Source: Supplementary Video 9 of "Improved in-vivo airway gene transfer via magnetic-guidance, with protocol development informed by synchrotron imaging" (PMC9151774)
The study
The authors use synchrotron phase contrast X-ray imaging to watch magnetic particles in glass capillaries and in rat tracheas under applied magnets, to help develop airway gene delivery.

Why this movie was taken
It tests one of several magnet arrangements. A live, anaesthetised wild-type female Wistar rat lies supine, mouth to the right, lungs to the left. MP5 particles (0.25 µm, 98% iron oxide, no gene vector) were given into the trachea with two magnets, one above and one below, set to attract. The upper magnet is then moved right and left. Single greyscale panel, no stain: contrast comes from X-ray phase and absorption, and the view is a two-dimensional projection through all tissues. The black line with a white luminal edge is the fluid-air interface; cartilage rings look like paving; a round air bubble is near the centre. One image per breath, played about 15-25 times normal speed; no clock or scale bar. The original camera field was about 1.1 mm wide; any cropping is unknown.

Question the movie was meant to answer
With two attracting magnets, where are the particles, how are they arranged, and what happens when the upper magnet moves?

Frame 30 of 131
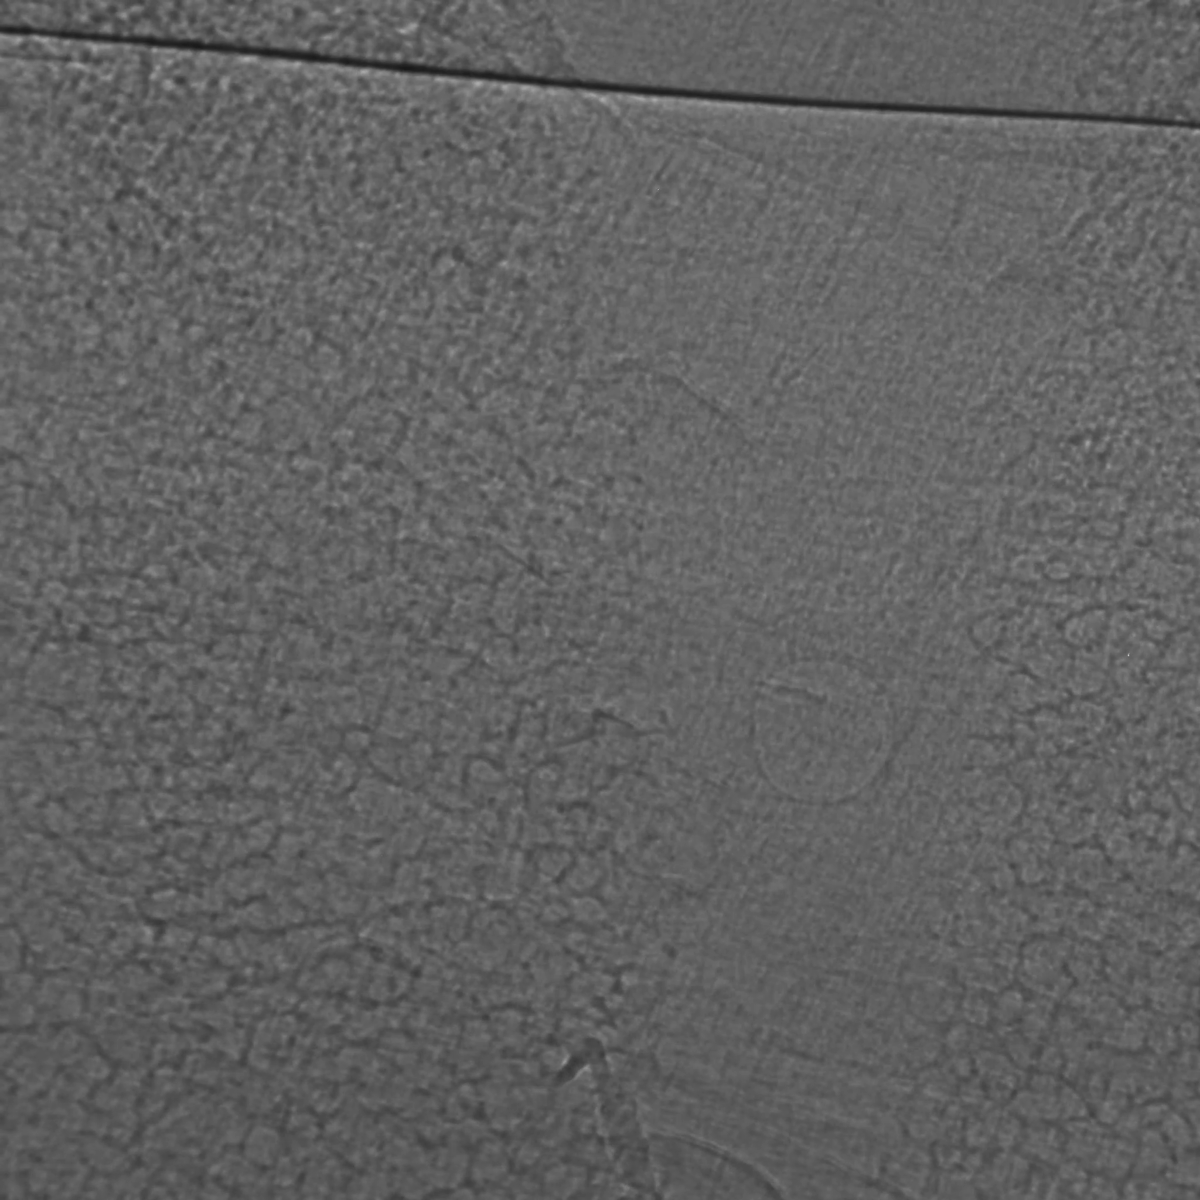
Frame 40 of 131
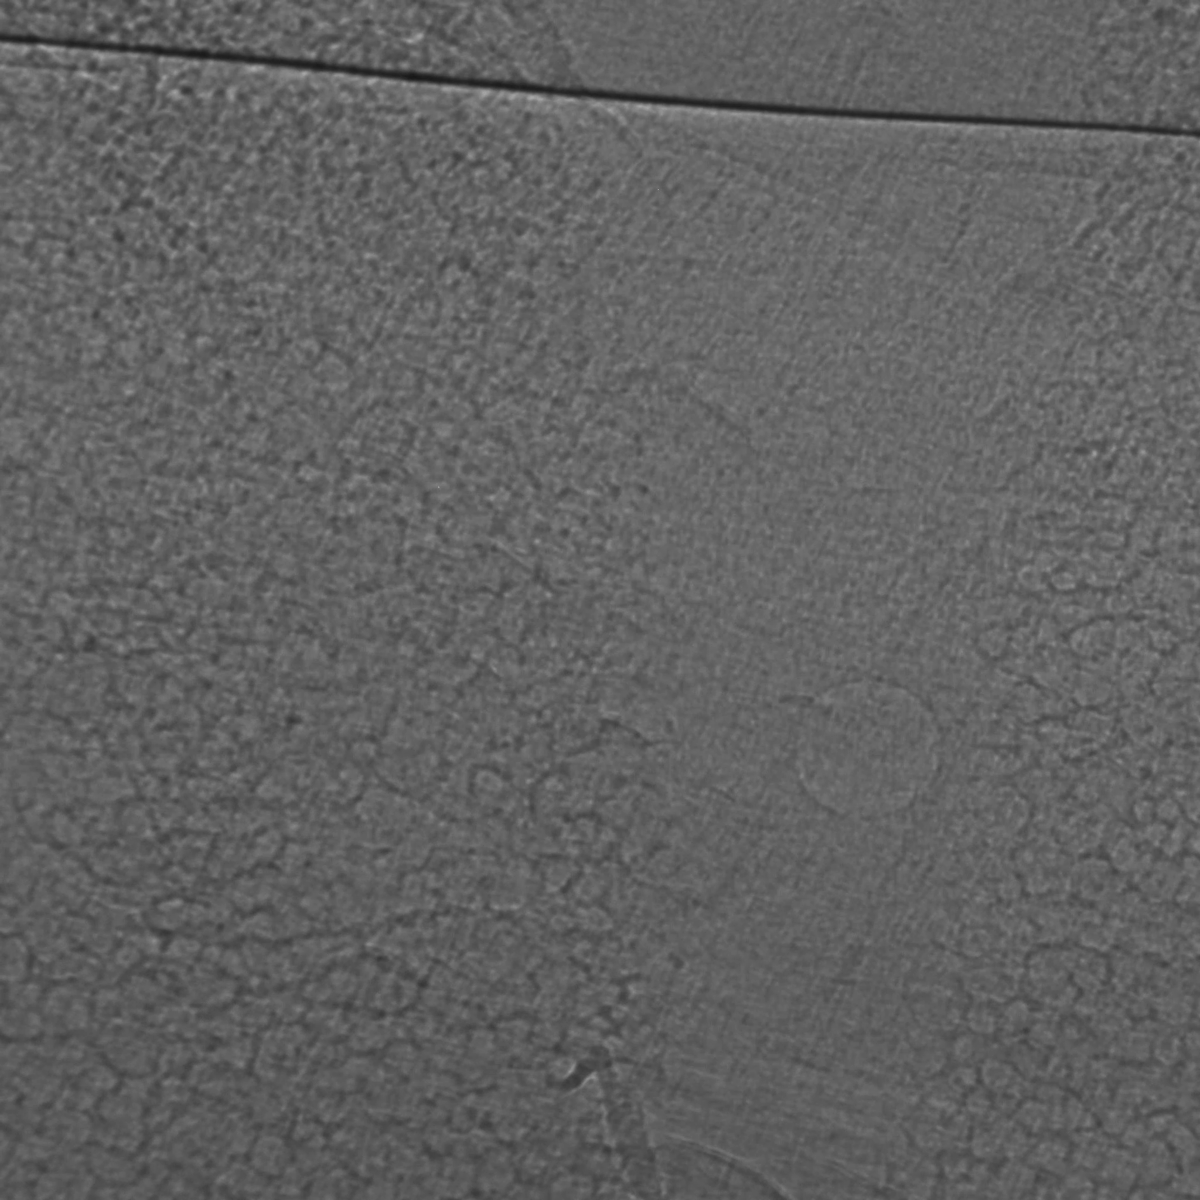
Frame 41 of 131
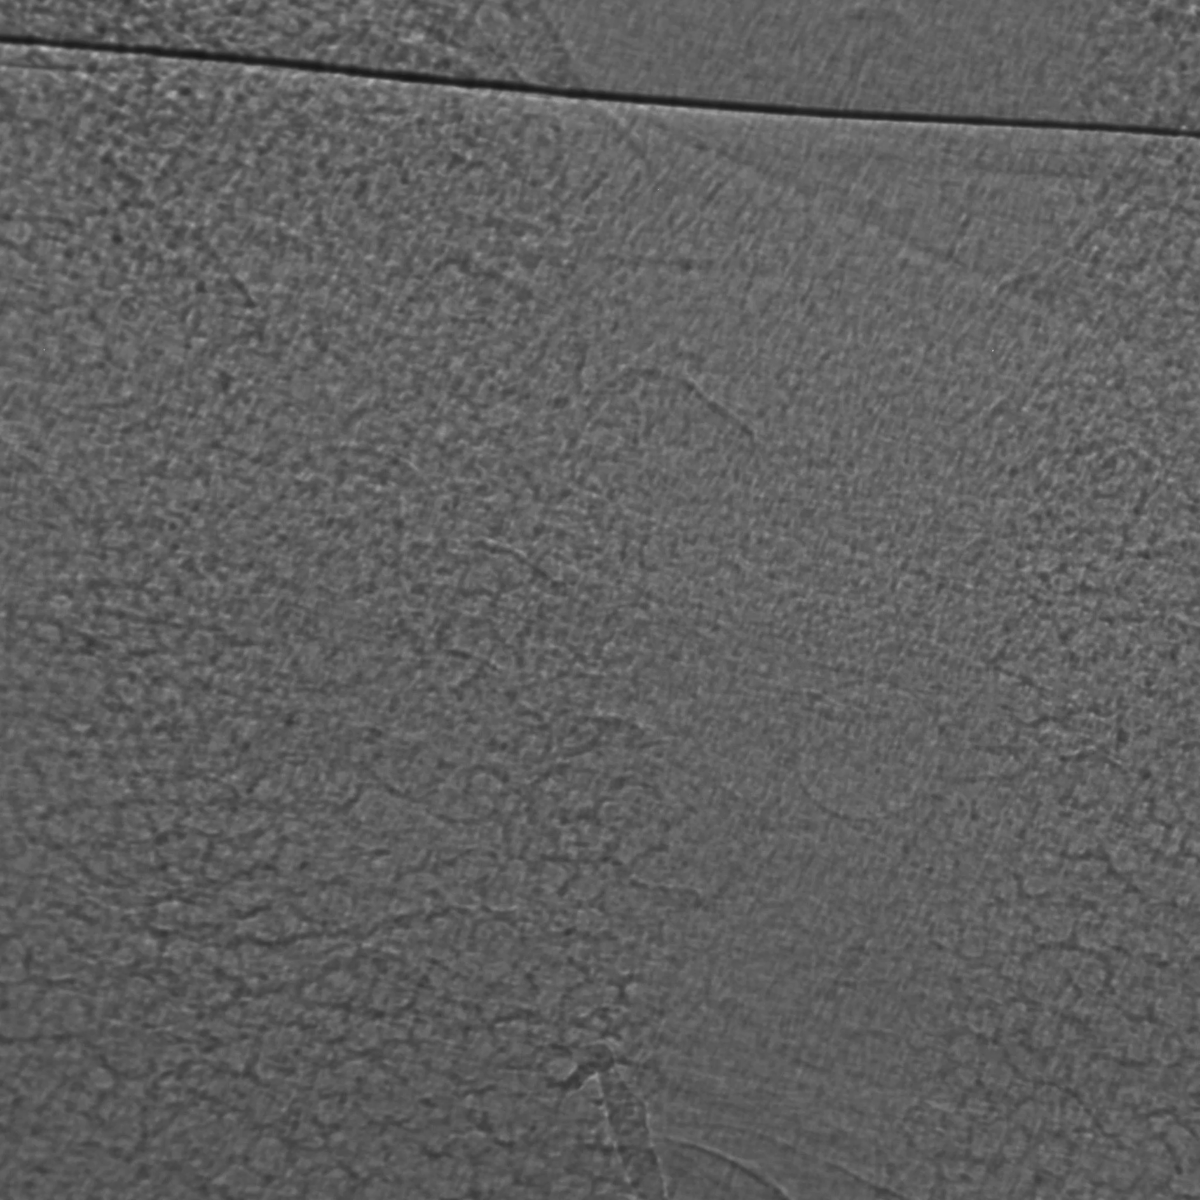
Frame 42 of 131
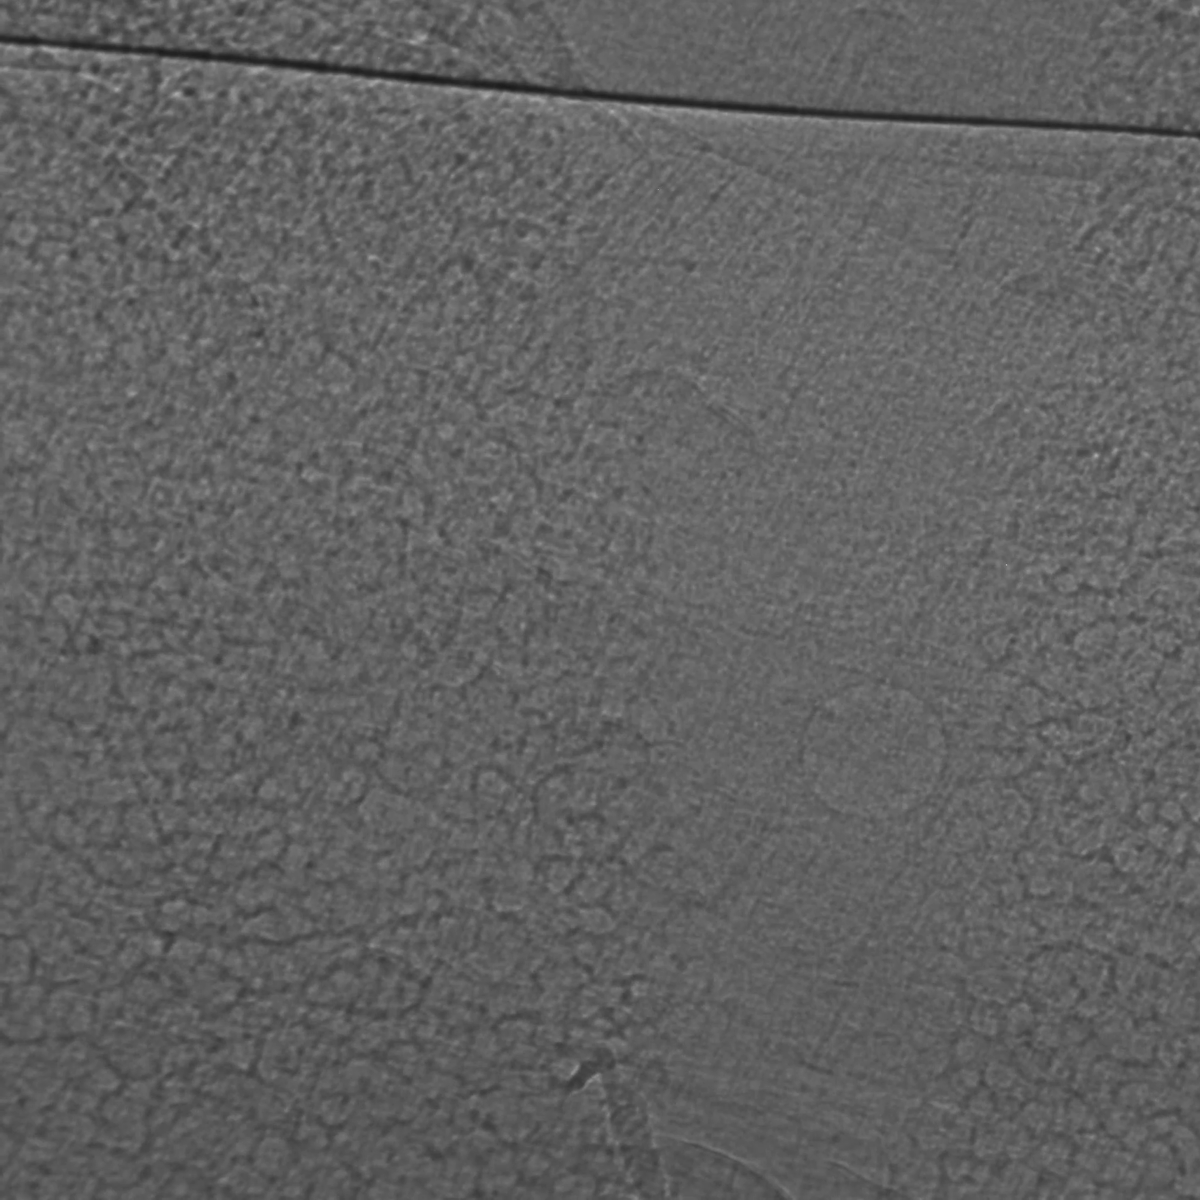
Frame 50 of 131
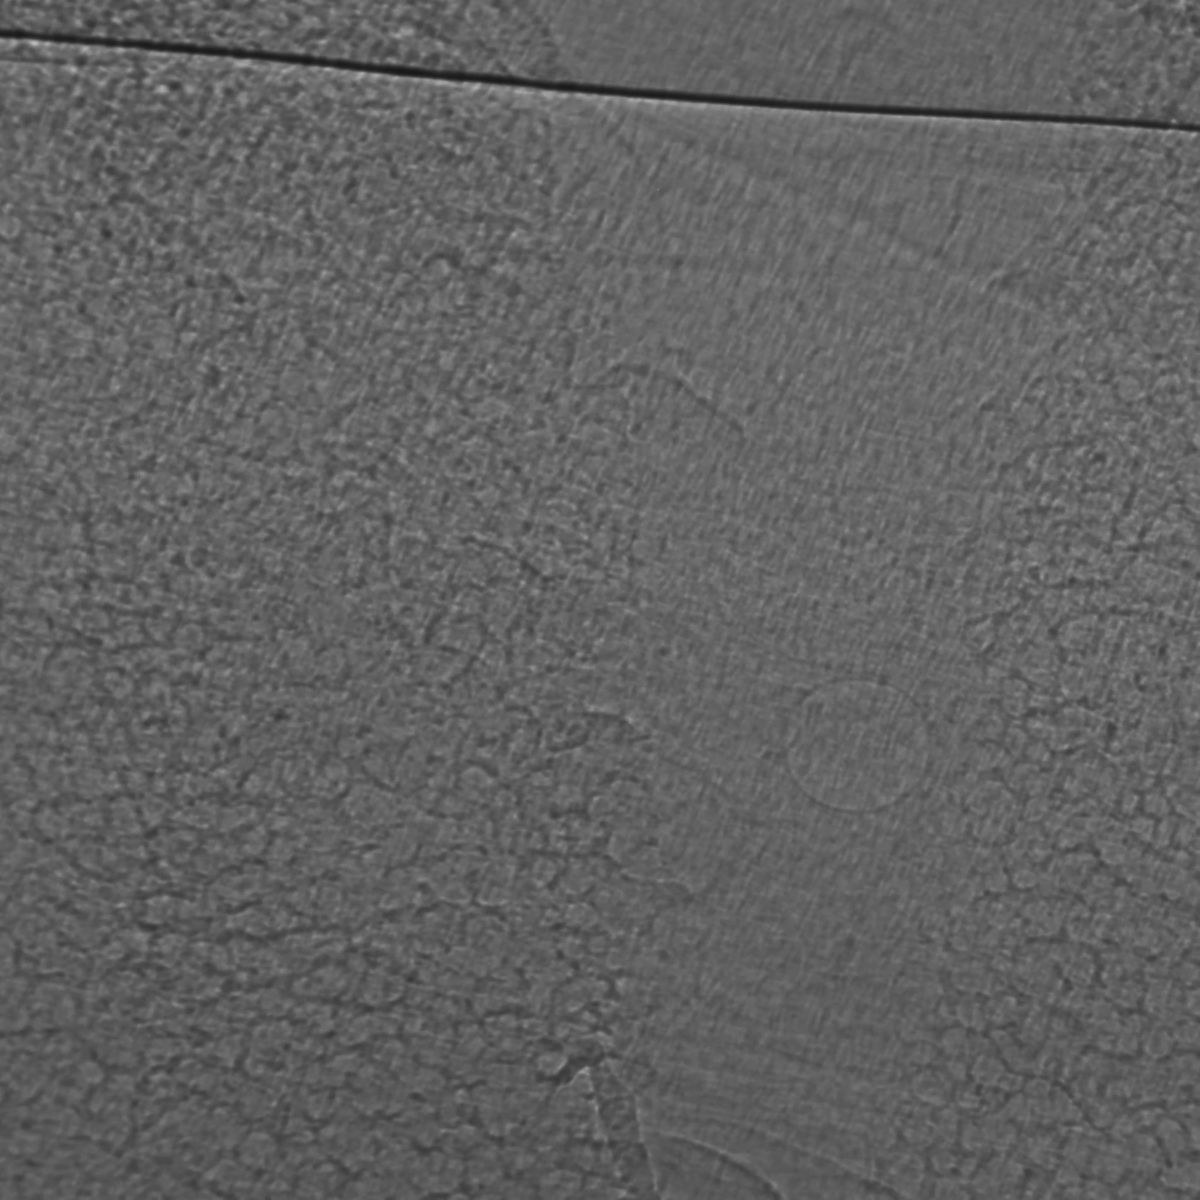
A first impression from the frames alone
An airway bubble is carried back and forth in step with the turning particle strings, including against mucociliary transport. Seen in frames: the bubble slides mouthward (about 24-42), back lungward (about 50-73) and mouthward again (about 78-104). Each time it goes the way the strings' ventral ends swing, and nearby wall features shift far less. Established: mucociliary transport runs toward the mouth, so cilia alone do not explain the lungward return. Inference: turning magnetic chains may push the bubble or drag the surface liquid like large artificial cilia, so a moving magnet might stir airway liquid as well as hold particles. The main rival is liquid displaced by pressure on the neck or by tracheal deformation. A magnetic force acting on particles attached to the bubble is another possibility.

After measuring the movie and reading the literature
Bubble moves with magnetic strings, already noted
In one live rat windpipe, a single air bubble followed the direction of all three main swings of magnet-driven particle strings, a coupling the authors had already noted in the video's legend; what pushes the bubble is untested.

What is untested comes first. Nothing in these files can show what pushes the bubble: there is no dummy magnet, particle-free run or tracer. I could not measure string movement beside the bubble, and 0 of 5 other movies repeat the event.

What is seen is firm. After removing tissue motion, measured on cartilage at both sides and a fixed notch, one bubble slides mouthward by 136 px, returns lungward by 126 px, then goes mouthward by 272 px. The wall shifts only between -10 and +23 px. An uncorrected kymograph agrees, so roll or drift does not explain it.

Strings near the ventral surface swing between about -35 and +38 degrees. The bubble goes the same way in 3 of 3 main swings. 'In step' is too strong. On the two mouthward swings the bubble is half-way 7-8 breaths after the strings; on the return the delay vanishes if the string plateaus are used. Velocity correlation is 0.32 at zero lag, no better than shifted data. In frames 88-104 the bubble creeps 100 px while string angle is mostly constant. After frame 111 the strings partly swing back and the bubble stays within 3 px. The angle was measured 400-600 px above the bubble, and is noisy around frames 25-33.

The best guess is that strings, with the liquid or mucus holding them, carry the bubble; debris travels with such strings in a capillary. I put this at about one half. A pull on particles attached to the bubble would fit the late creep. Liquid moved by magnet-related deformation of the neck also remains, since wall shift follows string angle (r=0.66), although the wall is nearly still during the creep. Cilia alone would not carry the bubble lungward.

In S7, 3 of 3 tracked bubbles stay with the tissue while strings swing lower in the field, and bubbles in S8 and S1 do not oscillate. They may not lie in string-bearing liquid, so they are weak controls, but they count against a general rule.

The coupling is in the source: the legend says the central bubble 'was also moved with the MP5 strings'. No figure caption names this movie; I opened Figs 3 and 8. Magnetic carpets carrying fluid and cargo are known on the bench (PMC8564456). New here are only the numbers for one bubble in one rat.

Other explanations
1. Particles on the bubble pulled by the field gradient (about 0.2). FOR: creep while string angle saturates. AGAINST: the bubble stopped at 848-851 px in f41-49 at a roughly similar angle (26-38 deg); no particle shell resolved. 
2. Liquid moved by magnet-related pressure or deformation of the neck (about 0.2). FOR: wall shift follows string angle (r=0.66 whole movie, 0.88 in f19-80) and bubble (r=0.83 in f19-80). AGAINST: wall shift is rigid to within 7 px, and nearly still during the f88-104 creep. Needs a dummy magnet. 
3. Bubble outside the lumen, carried by skin or surface liquid (about 0.05-0.1). FOR: bubbles outside the lumen occur in S6 and S8. AGAINST: none of the four other S9 features tracked moves with it. 
4. Roll, shift or projection (under 0.03). AGAINST: both wall patches agree to about 1 px; roll gives no axial travel. 
5. Mucociliary transport alone (under 0.02). AGAINST: lungward return of 126 px. It may add to the larger second mouthward run (inference).

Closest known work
Nearest: PMC9151774 (opened; the source). Same movie and same statement that the bubble moves with the strings. Left as new: only the numbers (three excursions, timing, creep, final loss of coupling). 
PMC8564456 (opened in passages): magnetic pillar carpets carry liquids and solids under a moving magnet; same principle, but engineered pillars on a bench. 
PMC6662859 (opened in passages): mucociliary marker motion in excised rat trachea is heterogeneous in direction; no magnet. 
PMC6161502, PMC7250860, PMC3304323, PMC10967820 (abstracts only): artificial or magnetic cilia moving fluid or meeting mucus.

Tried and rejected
Roll, shift or projection: rejected. Tracking error: rejected (raw kymograph; ring visible late). Strict in-step motion: rejected (zero-lag velocity correlation 0.32). A constant 5-8 frame lag on all swings: withdrawn, because the return swing depends on the end point chosen. Image correlation for string translation: uninformative, no positive control. One S8 wall patch lost its match and was not used; the S1 glass-mark track was unstable. Searches of titles and abstracts found no separate report of a bubble moved by magnetic strings in an airway.

